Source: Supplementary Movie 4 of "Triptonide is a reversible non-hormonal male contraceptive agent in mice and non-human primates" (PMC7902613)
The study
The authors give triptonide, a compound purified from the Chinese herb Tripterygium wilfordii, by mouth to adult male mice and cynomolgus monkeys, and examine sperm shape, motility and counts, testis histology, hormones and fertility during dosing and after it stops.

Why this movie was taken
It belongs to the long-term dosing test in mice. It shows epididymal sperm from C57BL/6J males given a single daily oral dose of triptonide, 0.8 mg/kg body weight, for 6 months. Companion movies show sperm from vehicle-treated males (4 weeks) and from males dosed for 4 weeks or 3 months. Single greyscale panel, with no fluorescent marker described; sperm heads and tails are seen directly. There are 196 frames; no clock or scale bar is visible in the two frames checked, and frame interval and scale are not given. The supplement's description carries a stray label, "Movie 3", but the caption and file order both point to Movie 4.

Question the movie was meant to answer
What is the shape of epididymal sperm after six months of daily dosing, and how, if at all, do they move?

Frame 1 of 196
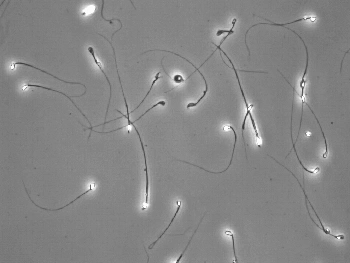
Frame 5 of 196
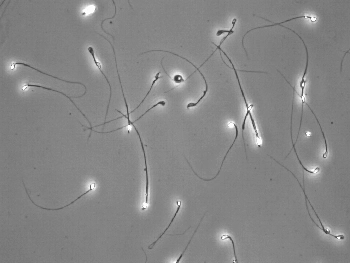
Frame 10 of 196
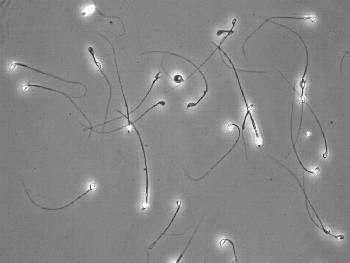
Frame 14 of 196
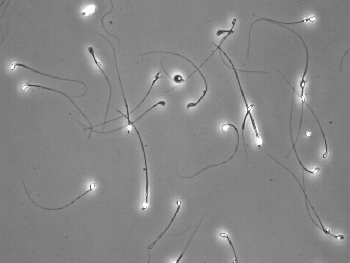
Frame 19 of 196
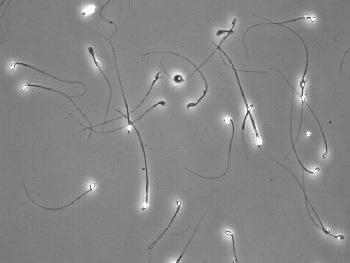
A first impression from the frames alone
The circling sperm turns more per beat as its beat slows and its neck curl broadens. At similar beat phases (about frames 6, 23, 40), the axis turns by eye less than ten degrees per beat. Later beats average nearer twenty. Over the same period the beat lengthens from about 17 to about 20 frames, and the loaded neck curl seems broader (28 versus 129, 147 and 184). Running out of ATP would slow the beat, but would not obviously increase the turn. In other work, hyperactivated mouse sperm beat more slowly, with larger and more asymmetric bends, so a rising calcium signal is one possibility. Changing distance from the glass or interaction with the overlapped neighbours is another. The notes treat the bias as constant.

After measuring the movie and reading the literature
A circling sperm's turn follows its tail bend
In one drug-exposed mouse sperm that swims in circles, each beat turns the cell by an uneven 11 to 27 degrees, averaging more late in the movie when beats are slightly longer and more one-sided, but its neck curl does not broaden and the cause is untested.

A sperm whose beat is lopsided and which does not roll swims in a circle; this is established for mouse sperm. The centre cell here is such a cell. The first reader proposed that it turns more per beat as its beat slows and its neck curl broadens, perhaps from rising calcium.

The evidence is 1 cell and 10 beats. I traced the tail in 194 of 196 frames and measured turn at matched phase. Turning is higher late (22 against 15 degrees, p = 0.04) but not steady: 13, 12, 23, 16, 11, 24, 24, 17, 18, 27. Without the last beat the trend is not significant (p = 0.27), although no circular shift of the series gave so large a difference. Frames 6 to 23 turn about 20 degrees, not under ten. The beat lengthens slightly, from about 16 to 19-22 frames, mainly at the end. The neck curl does not broaden; the frames compared were at different phases.

What does rise is the one-sided bend of the whole tail, from about 119 to 128 degrees between the first and last five beats (rho 0.81). Beats with more bend turn the cell more, in this cell and in the circling cell of the 4-week movie (median r 0.69 and 0.65). That is the ordinary mechanism of circling. In this cell longer beats also turn more, but in the 4-week circler that link is slightly reversed, so I do not generalise it. An earlier comparison of mine that showed no bend link used mismatched windows and is withdrawn.

So the reader was right that late beats are somewhat slower, more one-sided and turn more on average, and wrong about the neck curl and the early turns. The reader's cause is untested. The tail overlaps neighbours in most late frames, yet the turn also varies twofold when it is mostly clear of them. Calcium and ATP were not measured, and chance over ten beats remains a serious rival.

The rise does not repeat: the 4-week circler turns a constant 8.2 degrees over 27 beats. No untreated circler was tracked, so nothing can be said about the drug.

The paper passages, Figs 1, 3 and 4 and supplementary legends examined show no beating over time. The nearest known work reports slower beating with faster rotation in progesterone-stimulated human sperm. What is left is a small, expected measurement.

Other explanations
1. Beat duration itself sets the turn, about 20%. For: period-turn link in this cell (single-phase median r 0.63); slope 3.9 degrees per frame against 1.1 for constant-speed rotation; no time trend left once period is included. Against: reversed in the Movie 2 circler, whose period varies little.
The remaining rivals concern what changed bend or period late; they can act together.
2. Contact with neighbours, about 35%. For: tail overlaps a neighbouring pair in most late frames, and the slowest beat is there. Against: in the 4 windows most clear of static cells the turn still ranges from 11 to 24; nearness does not predict turn (rho 0.39, p = 0.26).
3. Calcium or hyperactivation-like change, about 15%. For: slower, more one-sided beats with more turn. Against: no broader neck curl, two late beats (17.0, 18.5) below two of the first six (23.1, 23.6); not measured.
4. Shared ATP, temperature or light effect, about 15%, for the slowing. For: the bottom-edge cell goes from about 18 to about 20 frames per beat, with a disturbed stretch near frames 90-135. Against: the upper-right cell is irregular (18 to 29, no clean trend); would not by itself raise turn.
5. Chance variation over ten beats, about 35%. Turn trend p = 0.054, p = 0.27 without the last beat.
6. Playback or tracing artefact, under 5%: no repeated frames, 24-frame spikes are compression keyframes; two tail lengths agree.

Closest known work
Nearest: PMC5680276 (opened, passages): tethered human sperm rotate at a speed that drifts within a cell and follows second-harmonic intensity; progesterone slows the beat and increases rotation. Same: slower beat with more rotation. Different: human, tethered, hormone-stimulated. Here second-harmonic amplitude did not predict turn (rho 0.41, p = 0.24; its phase not tested).
PMC4354980 (opened, passages): in mouse sperm that do not roll, flagellar asymmetry dictates circular paths. Same: the cause of circling. Different: normal sperm; no turn for single beats in the passages read.
PMC13187331 (opened, passages): bull sperm; asymmetric beat rotates the cell in each beat, and path curvature rises with asymmetry. Same: bend sets turn. Different: species.
PMC7616081 (abstract only): algal beat intervals fluctuate with memory.
Left as new: only a beat-by-beat measurement in two circling sperm from treated mice, in the direction these papers predict.

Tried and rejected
My first reading, that turn follows beat duration and not mean bend, was dropped: bend had been measured over a different window from turn, matched windows show the bend link, and the duration link fails in Movie 2. Whole-tail bend peaks gave no stable period. Tile-by-tile period search returned half and double periods. First Movie 2 trace jumped between cells and was replaced. Periods of other tethered cells were too irregular for a slowing comparison. A turn rising across beats, injected into the measured residual, was recovered (late minus early 7.8).

